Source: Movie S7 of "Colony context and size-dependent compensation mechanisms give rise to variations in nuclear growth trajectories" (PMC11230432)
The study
The authors film human induced pluripotent stem (hiPS) cells growing as flat, tightly packed epithelial colonies, segment and track each nucleus in 3D, and ask how nuclear size and shape vary between cells, across the colony and over time.

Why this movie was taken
It shows one measured feature, nuclear height, in the untreated "Medium" colony, one of three baseline colonies. WTC-11 cells express mEGFP-tagged lamin B1, which outlines the nucleus in interphase. Spinning-disk 3D stacks (20x/0.8 NA) were taken every 5 min for about two days, with no media change during imaging. Single panel: not raw fluorescence, but maximum projections of computed 3D segmentations, one shape per nucleus. Colour gives height, cyan for short and magenta for tall (4 to 11 µm in the companion movies; probably the same here). Grey nuclei are not explained; probably excluded from analysis. Apparent 2D size and shape can mislead. Clock in h:min, 00:00 to 47:20; scale bar 100 µm; 10 frames per second.

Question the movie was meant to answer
Does nuclear height change over time and with position in the colony, and if so how and how fast?

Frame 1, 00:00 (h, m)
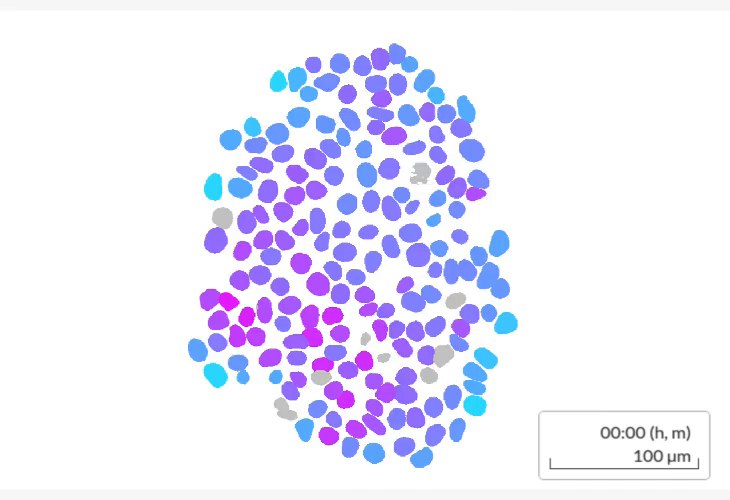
This is an epithelial colony of human iPS cells, a single sheet joined by cadherin junctions and anchored to matrix, with one shape for each segmented nucleus. Lamin B1 lines the inner nuclear membrane, so it reports the interphase nuclear envelope; at mitosis the lamina disassembles and that outline is lost. A nucleus's height depends on its volume, which grows through interphase, and on how its cell is shaped. In other epithelial monolayers, cells pulled wide by their neighbours carry flat nuclei, so cell shape sets nuclear height (PMC4726213). Undifferentiated iPS cells lack the actin cap that presses down on nuclei in many adherent cells (PMC3344930), so cell shape probably matters most here, and crowded, narrow cells should let nuclei stand taller. The movie asks whether height follows position, time or both as cells divide over two days.

At the start, roughly 180 nuclei occupy a colony about 210 by 280 µm, and height is already uneven. Nuclei at the margin, where cells have a free side and probably spread outward, average about 1 µm shorter than interior ones if the companion 4 to 11 µm scale applies. The tallest cluster in one flank and its neighbouring interior rather than at the geometric centre, so local packing probably matters as well as distance from the edge. Neighbours also differ, perhaps through cell-cycle stage. A ragged, unscored nucleus could be mitotic, dying or poorly segmented; one frame cannot tell.

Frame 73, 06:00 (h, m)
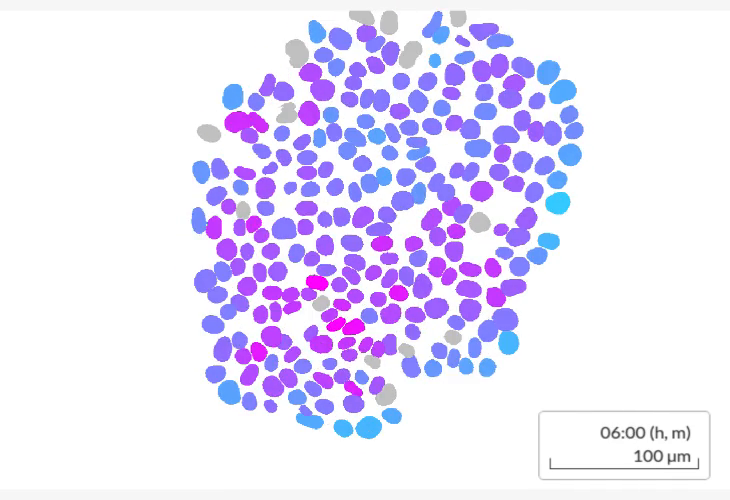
The colony goes through a burst of divisions, and its nuclei become smaller, more tightly packed and, for a time, taller. The count rises from about 180 to 255, and 45 or so of those appear between 4 and 6 h. Over the same hours median nuclear volume in the companion volume map of this colony falls from about 800 to 635 µm³, as expected when many cells have just halved their nuclei. The sheet also widens from about 210 to 265 µm, but number outpaces area. Tighter neighbours narrow each cell and probably push its nucleus upright: interior height rises by roughly 0.5 µm until 5 h, then begins to ease.

The rise is neither steady nor uniform. Much of one half was still relatively flat at 1 h. By 4 to 5 h the tallest nuclei gather near the opposite margin, lining gaps. In the colony's paired lamin B1 fluorescence those gaps hold mitotic cells, with lamin spread through the cytoplasm around a dark chromosome mass. By 6 h small daughters have filled in and the patch is less extreme. Clustered division therefore accompanies this peak; neighbours were probably squeezed by rounding cells, though contraction may also have helped.

Most rim nuclei remain about 1 µm shorter than the interior, supporting an effect of the free edge. Some unscored nuclei are now simply cut by the field boundary.

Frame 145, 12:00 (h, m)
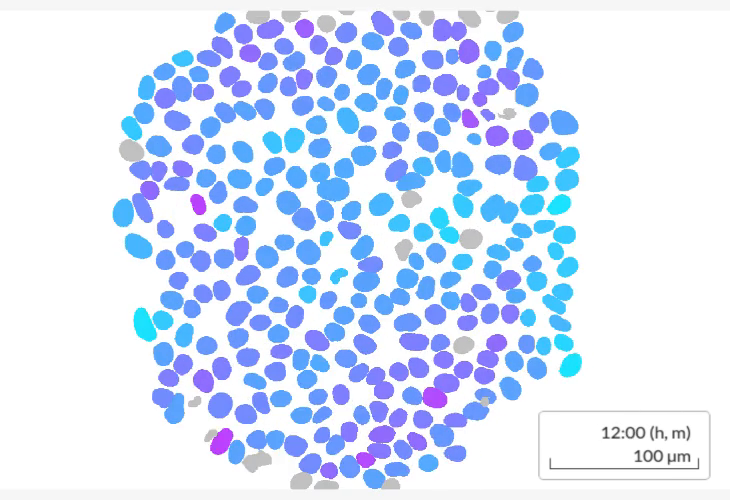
The colony is now spreading faster than division fills it, and its nuclei are flattening. From 6 to 12 h it widens from about 265 to 315 µm, nuclei move apart and many gain broader outlines, while the deep interior drops from about 8 to 6.4 µm. Median volume in the companion map rises over these hours, from about 635 to 710 µm³, so nuclei flatten while they grow. That is reshaping rather than volume loss, probably because each cell gains area and thins.

Flattening starts in one half by 8 h and spreads, with one interruption. Between 9 and 10 h, a flank's nuclei bunch together and become very tall, from about 8.0 to 9.3 µm, up to the rim as that margin draws inward. They drop back by 10:20, and short nuclei line that edge again by 11 h. Nuclei there stay large until the peak, and only a few nearby cells divide, so a local contraction followed by re-spreading fits better than a wave of division, though actomyosin is not imaged. Neighbours can therefore change height together within an hour, and a free edge does not guarantee a flat nucleus.

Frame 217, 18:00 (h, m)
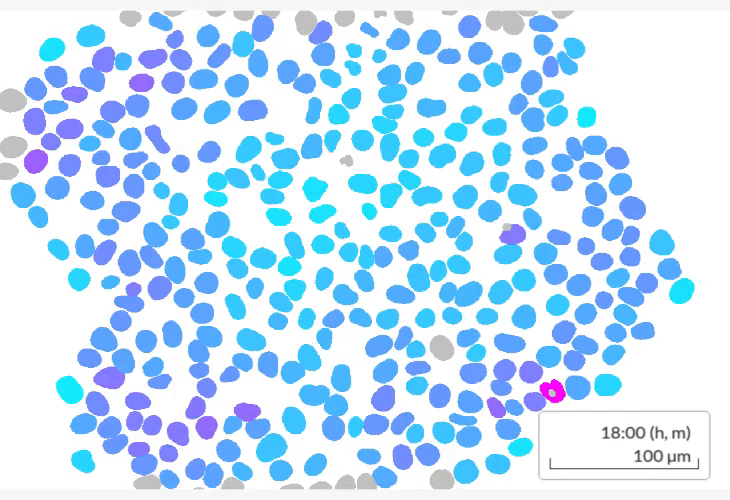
The colony keeps spreading, and flattening is now deepest in its interior, not at its edge. The sheet widens from about 315 to more than 400 µm at mid-height, and one corner runs out of the field. Interior nuclei move apart. The shortest group, just off-centre at 13 to 14 h, extends across most of the middle by 16 h, then changes little. Taller nuclei remain in the flanks, behind a broken fringe of short ones. So the earlier flat-rim, taller-interior pattern has reversed, while median nuclear volume in the companion map still climbs from about 710 to 810 µm³.

Outward-crawling margin cells probably stretch the middle through their junctions, but interior cells actively spreading would look the same. Some short nuclei in the upper interior are also small, so recently divided cells contribute there.

One margin bunches and grows tall at about 13 h, then relaxes by 14 h as it spreads. An unscored nucleus in that margin crumples at 12:25 and is scraps by 12:45; the paired fluorescence and bright-field show bright, refractile debris left behind. Cells probably closed around a dying neighbour, and another then divided in the same place, so this bunching need not be a spontaneous contraction. Isolated extreme heights beside unscored fragments, as at 16 and 18 h, coincide with bright clumps in the fluorescence, so they are probably debris merged into the segmentation.

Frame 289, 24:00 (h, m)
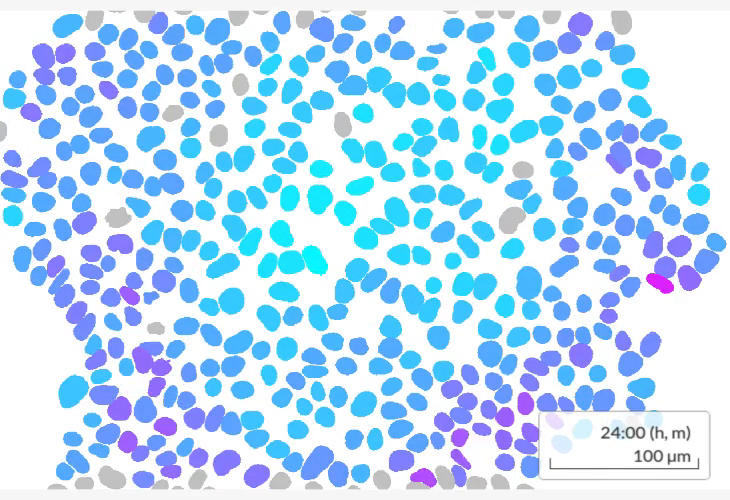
A second burst of divisions runs through the colony, and nuclear height rises and falls with it over a few hours. Nuclei increase from about 330 to 405 between 18 and 21 h although some leave the field, nuclei stand closer together, and median volume in the companion map falls from about 810 to 680 µm³ by 22 h. Mean height climbs from about 6.2 to 6.6 µm by 21 h, chiefly along the flanks and lower colony, leaving the shortest group confined to part of the upper middle. Crowding by new daughters is the likeliest reason that so many cells heighten together, though contraction could add to it. From 22 to 24 h spreading catches up and the interior flattens again, its shortest nuclei becoming broad and widely spaced, inside a taller periphery.

The sheet widens from about 420 to 475 µm. At one concave margin, short edge nuclei give way to taller bunched ones by 20 h, then cells advance and partly fill the recess. Across the colony, a new indentation opens by 24 h beside very tall nuclei. In the paired fluorescence mitotic cells, which have no lamina outline, sit in and beside it from 23:50, so part of this gap is dividing cells rather than a retracted margin, and their rounding may be squeezing the tall neighbours.

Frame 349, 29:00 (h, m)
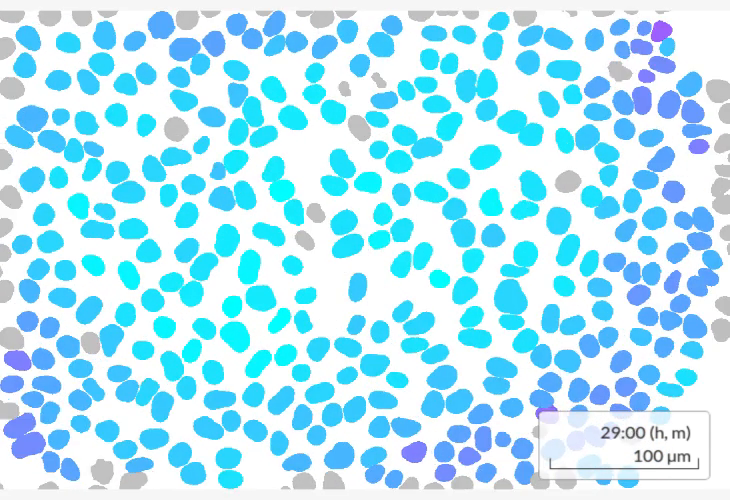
The colony keeps spreading, and the flat interior grows outward until it takes in most of one flank. At 24 h that flank's nuclei were crowded and fairly tall. They lower step by step, mostly between 25 and 28 h, and stand farther apart as their margin advances, fills its concavity and leaves the field. Median nuclear volume in the companion map rises meanwhile from about 700 to 780 µm³, so these are growing interphase nuclei being flattened. This slow, directional flattening differs from the earlier hour-scale bunching, and fits a sheet whose cells gain area and thin as the edge moves outward. Margin-driven stretching would do this, though active spreading of interior cells remains possible.

The opposite margin also advances: its indentation fills by about 26 to 27 h and the very tall nuclei beside it lower. Mitotic cells lie among those tall nuclei at 25:00 to 25:20 in the paired fluorescence, so the end of division may explain the lowering as well as a relaxing retraction. Nuclei there stay closer together and somewhat taller, so crowding still tracks height.

Interior gaps open and shift because cells divide. At 27:00 one interior nucleus is ragged and unscored, by 27:10 it has left a gap, and by 27:40 two small nuclei lie there; the paired fluorescence shows the mitotic cell in between.

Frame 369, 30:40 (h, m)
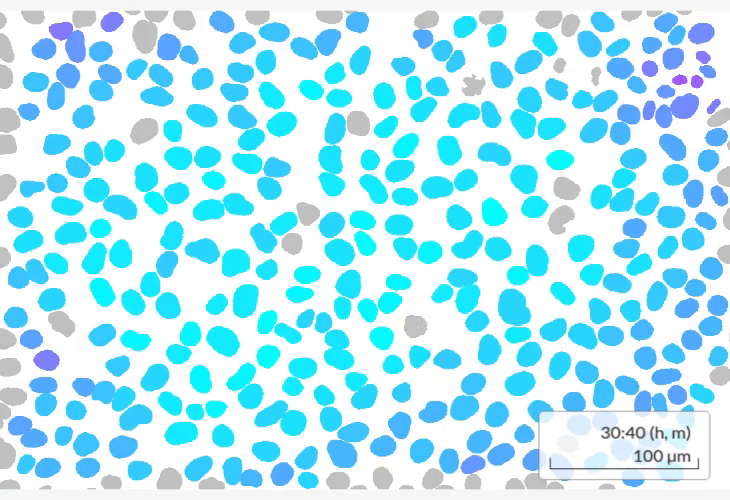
The colony is still spreading outward, and its interior stays flat while cells there divide. Persistently unscored nuclei serve as landmarks: those near the middle barely move, whereas one nearer the flank that flattened earlier drifts outward by about 20 µm. That graded displacement means this half is being stretched, probably thinning its cells, though it does not show whether margin or interior cells drive it.

These landmarks keep intact outlines throughout, longer than a typical mitosis, so being unscored does not by itself mean a nucleus is dividing. The central gap present at 29:00 does hold dividing cells: the paired fluorescence shows three neighbours with dispersed lamin B1 around dark chromosome masses, and several small nuclei fill the space between 29:20 and 30:05. Three neighbours dividing together suggests that nearby cells share cell-cycle timing. Near one corner another nucleus breaks into fragments at 30:05 and is gone by 30:25, becoming a mitotic cell in the fluorescence.

The opposite margin advances to the field edge and its middle nuclei lower. At one corner nuclei are bunched and tall at 29:15, lower by 30:05 and tall again by 30:40. Several cells there divide in that time, and the tiniest tall objects at 30:40 are newly reformed daughters, so dividing cells and crowded daughters explain much of this second rise without a repeated contraction.

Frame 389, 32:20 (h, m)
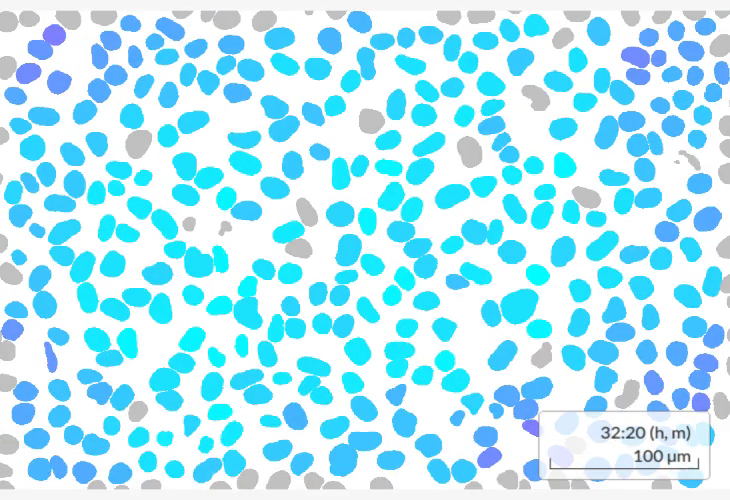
Cells in the flat interior are dividing, and their new nuclei start small and mostly short. Beside a persistently unscored nucleus, an indented neighbour at 30:40 vanishes by 30:55, leaves a gap, and is replaced by two small nuclei by 31:30. These separate and enlarge by 32:20. A nucleus nearby goes from intact to ragged to fragment over about 35 minutes, and small nuclei follow near its position. In the paired fluorescence both envelopes fold, brighten and disperse around a dark chromosome mass before lamin reassembles around the daughters, so these are mitoses, with about 40 minutes between outlines. Because the interior gains small nuclei without growing taller, local number alone does not set height.

The bunched corner lowers mostly between 30:55 and 31:15. Its number has gone up and its median nuclear volume in the companion map has fallen from about 780 to 580 µm³, so this group is largely new daughters, which flatten as they enlarge and space out; a relaxing contraction is not needed. The intact landmark in this half drifts about 15 µm outward while the central pair barely moves, so stretching probably occurs here too. A lone extreme height in the opposite corner disappears by 31:45, probably a segmentation error.

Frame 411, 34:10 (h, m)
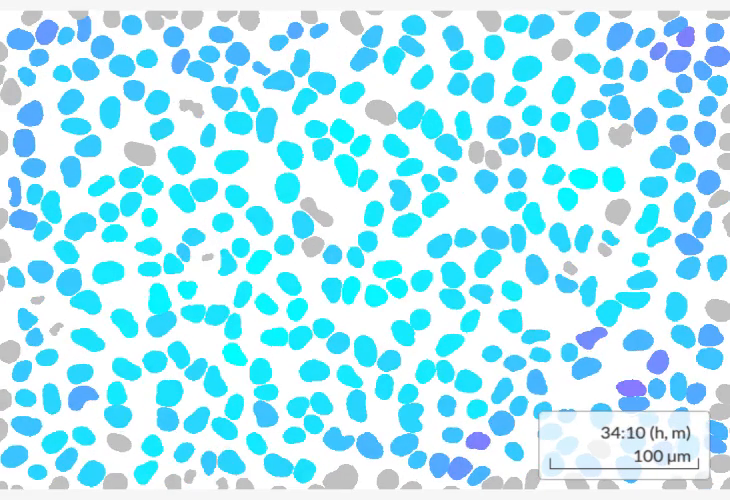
The flat interior keeps dividing without building up height. An intact, unscored nucleus in the upper interior vanishes by 32:40; by 33:05 two small unscored pieces lie where it was, and by 33:35 they form a compact pair that persists. This fits lamina breakdown and reassembly around daughters, and the pair staying unscored suggests that exclusion can follow a lineage, not just nuclear condition.

Nearer the flank, an exceptional nucleus, about 25 µm across against roughly 15 µm for its neighbours, stays whole until 33:35. It is ragged by 33:50 and gone by 34:10, leaving a wide gap. Its volume reaches the top of the companion map's scale, 1200 µm³, against a median near 750, so it is probably polyploid. The paired fluorescence shows one smooth outline folding and then dispersing through a large cell around dark chromosome masses, so this cell is entering mitosis, and nuclei bordering it grow about 0.5 µm taller, as if squeezed by its rounding. Another nucleus just above it shrinks and disappears by 33:50 as that cell too enters mitosis; small pieces lie nearby at 34:10.

Meanwhile one corner's nuclei grow taller until 33:15, then lower by 33:50, another brief, contraction-like episode confined to the periphery.

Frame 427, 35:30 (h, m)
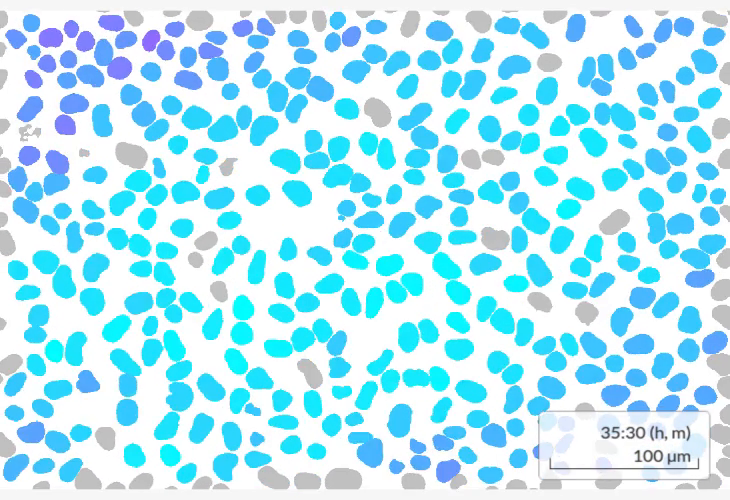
The colony's periphery heightens in one corner while the flat interior keeps dividing and loses cells. From about 34:35, nuclei there grow taller, first along the field's edge, then down the flank and inward. By 35:30 they are denser and smaller in outline, and the change is broader but less extreme at its peak. Their mean volume in the companion map hardly changes during the rise, so local contraction or inward crowding fits better than synchronous division. The opposite flank's few very tall nuclei lower by 34:50.

The exceptional large nucleus divides. Its gap stays open until two unscored nuclei appear on either side at 35:10, about 80 minutes after the envelope broke down and roughly twice as long as its neighbours take. Nuclei lining the gap stay raised until about 35:20, then drop by 35:35, as expected if rounding had squeezed them. The long mitosis fits an abnormal, probably polyploid cell.

The central unscored pair, intact for hours, breaks up between 34:35 and 35:05 without giving daughters. In the paired fluorescence both become bright scattered fragments that persist, so these cells are dying; a neighbour stands tall beside them. A mitotic cell occupies the adjoining gap from about 35:20. Near the opposite flank, one ragged nucleus vanishes by 34:25, and another turns ragged at 34:50 and is gone by 35:05, both entering mitosis.

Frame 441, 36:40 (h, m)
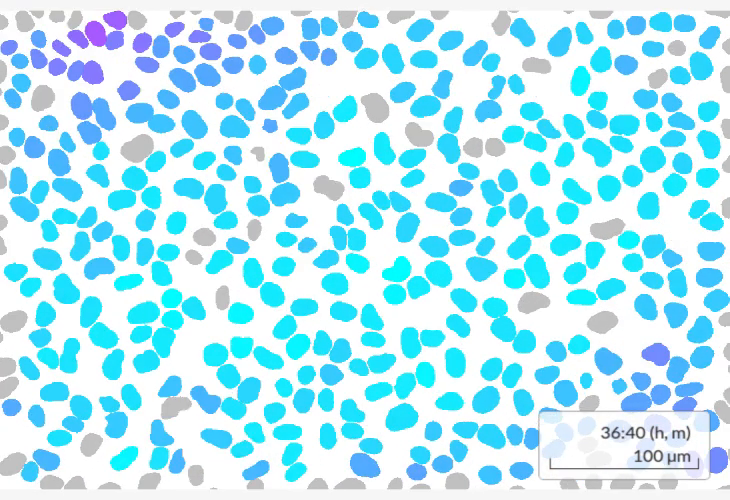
The colony is contracting or crowding at two corners, while the flat interior keeps dividing. In the already tall corner, height falls along the flank but stays extreme at the field edge, and moderately tall nuclei extend along that edge. In the diagonally opposite corner, a small dense group rises mostly after 36:15, while the flank above it lowers. An intact landmark beside this newer group drifts about 13 µm toward it, whereas its neighbour does not and the space between them widens. These two are the daughters of the exceptional large nucleus, so the movement is most simply sisters spreading apart after division and is weak evidence that the corner pulls inward.

Two divisions are better resolved. An unscored interior nucleus vanishes by 35:55, two fragments flank its site at 36:05, and both are small, scored nuclei by 36:15. Scored daughters from an unscored parent show that exclusion need not follow lineage, though the earlier unscored pair persists. Near the rising corner, another nucleus vanishes by 36:15 and two small ones flank its site by 36:40. Small nuclei also fill the central gap without restoring much height.

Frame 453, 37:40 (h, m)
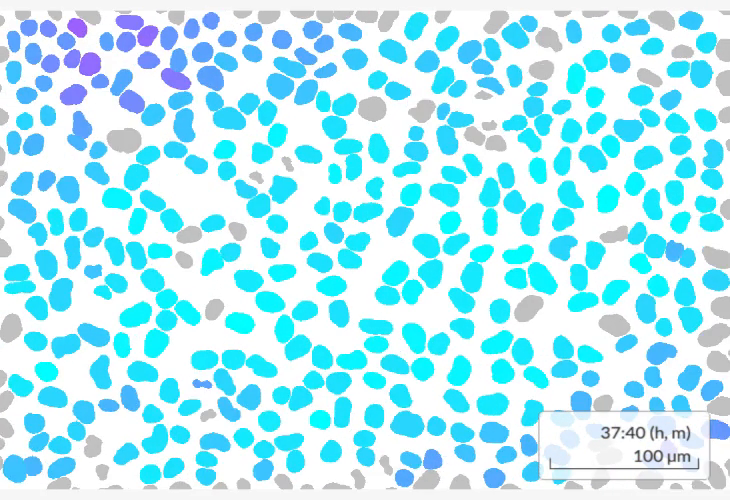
The flat interior keeps dividing, while the two tall corners start to relax. Near one flank, three parent nuclei lose their outlines one after another within about half an hour, so these neighbours are dividing in loose, not exact, synchrony. One is ragged at 36:50 and gone by 37:00, and two small nuclei lie near its site at 37:40. An unscored neighbour vanishes by 36:50, and two small scored nuclei flank its place by 37:20. Beside it, a lobed nucleus turns ragged at 37:10, disappears, and is replaced by two tiny pieces by 37:40. The paired fluorescence shows mitotic cells in these gaps, with roughly 30 to 50 minutes from lamina loss to a new outline. Several of these small nuclei first appear fairly tall, so daughters need not start short. The companion volume map supports shared timing: its median has been falling since about 32 h, as in the two earlier bursts of division.

The older tall corner peaks at the field edge until 37:30, then lowers, leaving tall nuclei scattered farther inward; neighbouring interior nuclei flatten. The opposite corner also lowers after about 37:00. Its landmark drifts another 9 µm or so toward it even so, continuing the separation of the two large sister nuclei rather than following any pull from the corner.

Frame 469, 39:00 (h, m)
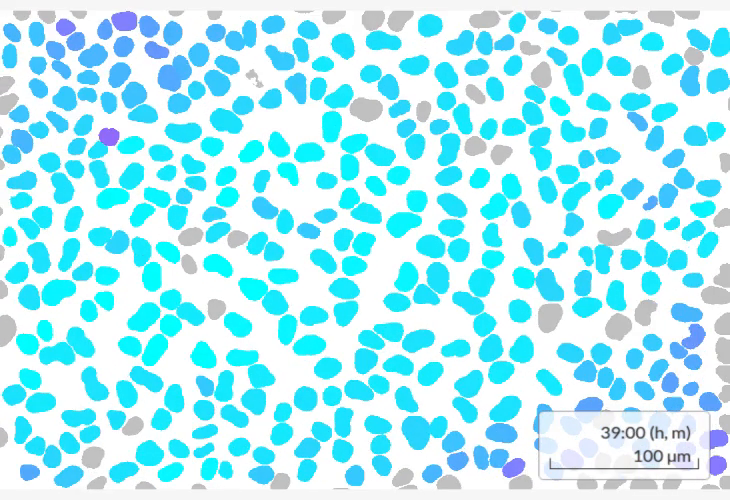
The two taller corners are changing in opposite directions while the interior stays flat and keeps dividing. The older tall corner stays high until about 38:05, then lowers in steps, leaving only scattered tall nuclei, as expected if contraction or crowding eases. The opposite corner grows taller again, especially along the flank and field edge from about 38:20, reversing its earlier relaxation. The large sister nucleus beside it now barely moves, whereas the other drifts steadily, about 15 µm, toward it and closes the space between them. Cells moving outward may therefore be piling up there; a local pull remains possible.

Near that flank, an indented nucleus loses its score at 38:05 and vanishes by 38:20; two small pieces flank its site at 38:45 and both are scored by 39:00. The paired fluorescence shows the mitotic cell and its separating daughters. Another above it enters mitosis as well.

Below the older tall corner, a large unscored nucleus dies. Intact until 38:40, it shrinks to a small round body by 38:50 and is a compact, isolated tall object by 39:00. In the fluorescence it has become intensely bright and condensed, and in bright-field a rounded, refractile cell sits at that site, so its extreme height is real but belongs to a dying cell lifted from the sheet, not to an interphase nucleus.

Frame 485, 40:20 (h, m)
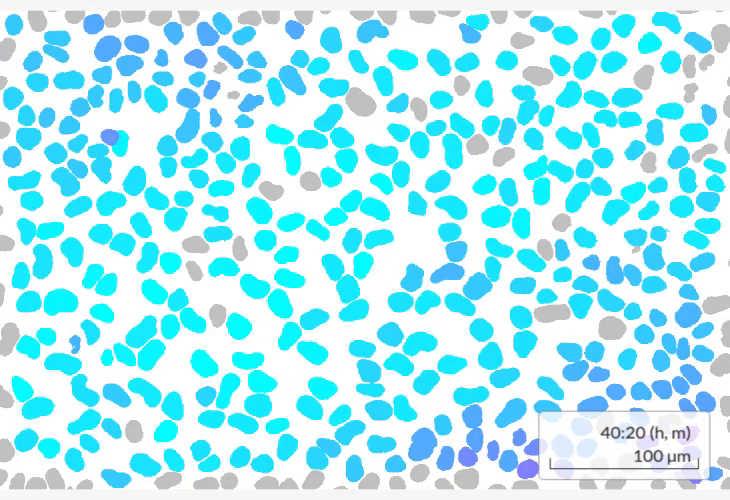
The taller corner where height was rising is extending along its flank, while a small patch of the flat interior also begins to rise. In that corner, tall nuclei reach farther inward along the field edge and up the flank by 40:20, crowded and narrow. The two large sister nuclei beside it have nearly stopped drifting, the outer one slipping back only about 4 µm. The companion volume map shows no wave of small daughters there, so local contraction or crowding fits the rise better than division. The interior patch is different: its taller nuclei border two cells in mitosis from about 39:50, so squeezing by rounding cells probably lifts them.

Farther up that flank, a curved unscored nucleus fragments between 39:40 and 39:55 as its neighbours become narrow and tall. They partly lower by 40:20. The paired fluorescence shows this nucleus brightening and collapsing into fragments that remain, and dark droplets spread there in bright-field, so neighbours are closing around a dying cell.

The older tall corner keeps lowering at the edge. Just inside it, nuclei fragment around 39:40, and by 40:20 several small, fairly tall nuclei surround the site; the fluorescence shows mitotic cells there, so these include daughters. The isolated tall object nearby persists as a condensed, dead nucleus.

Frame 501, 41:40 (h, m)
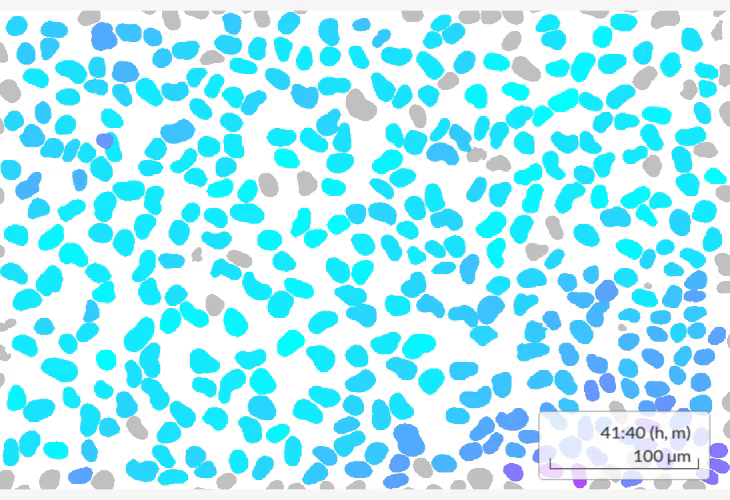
Cells in the taller corner briefly gather around two dying neighbours. The two large unscored sister nuclei move from about 40 to 27 µm apart between 40:20 and 40:45, while nuclei around them become narrow and very tall, rising on average from about 5.1 to 6.6 µm by 40:40. Both unscored nuclei are ragged at 40:45, reduced to scraps by 41:00 and gone by 41:15. No daughters follow. In the paired fluorescence they crumple into bright fragments that remain at 41:40, and in bright-field dark droplets spread over the site, so these daughters of the exceptional nucleus die together about 5.5 h after their long mitosis, fitting an abnormal division. Dying cells contract, and in other epithelia their neighbours crawl in and tighten actomyosin around them (PMC7810754); either would draw this group together, though force is not imaged. The gathering eases by 41:40, although nuclei at the field edge stay extreme.

Division is probably adding to the crowding: farther up this flank, an unscored nucleus vanishes by 40:45 and two small pieces flank its site at 41:15. The flank ends with many small nuclei of moderate height, and the raised zone now joins the patch of interior that was rising.

The older tall corner mostly flattens after 41:00 as its nuclei spread apart, so the two corners are not changing together.

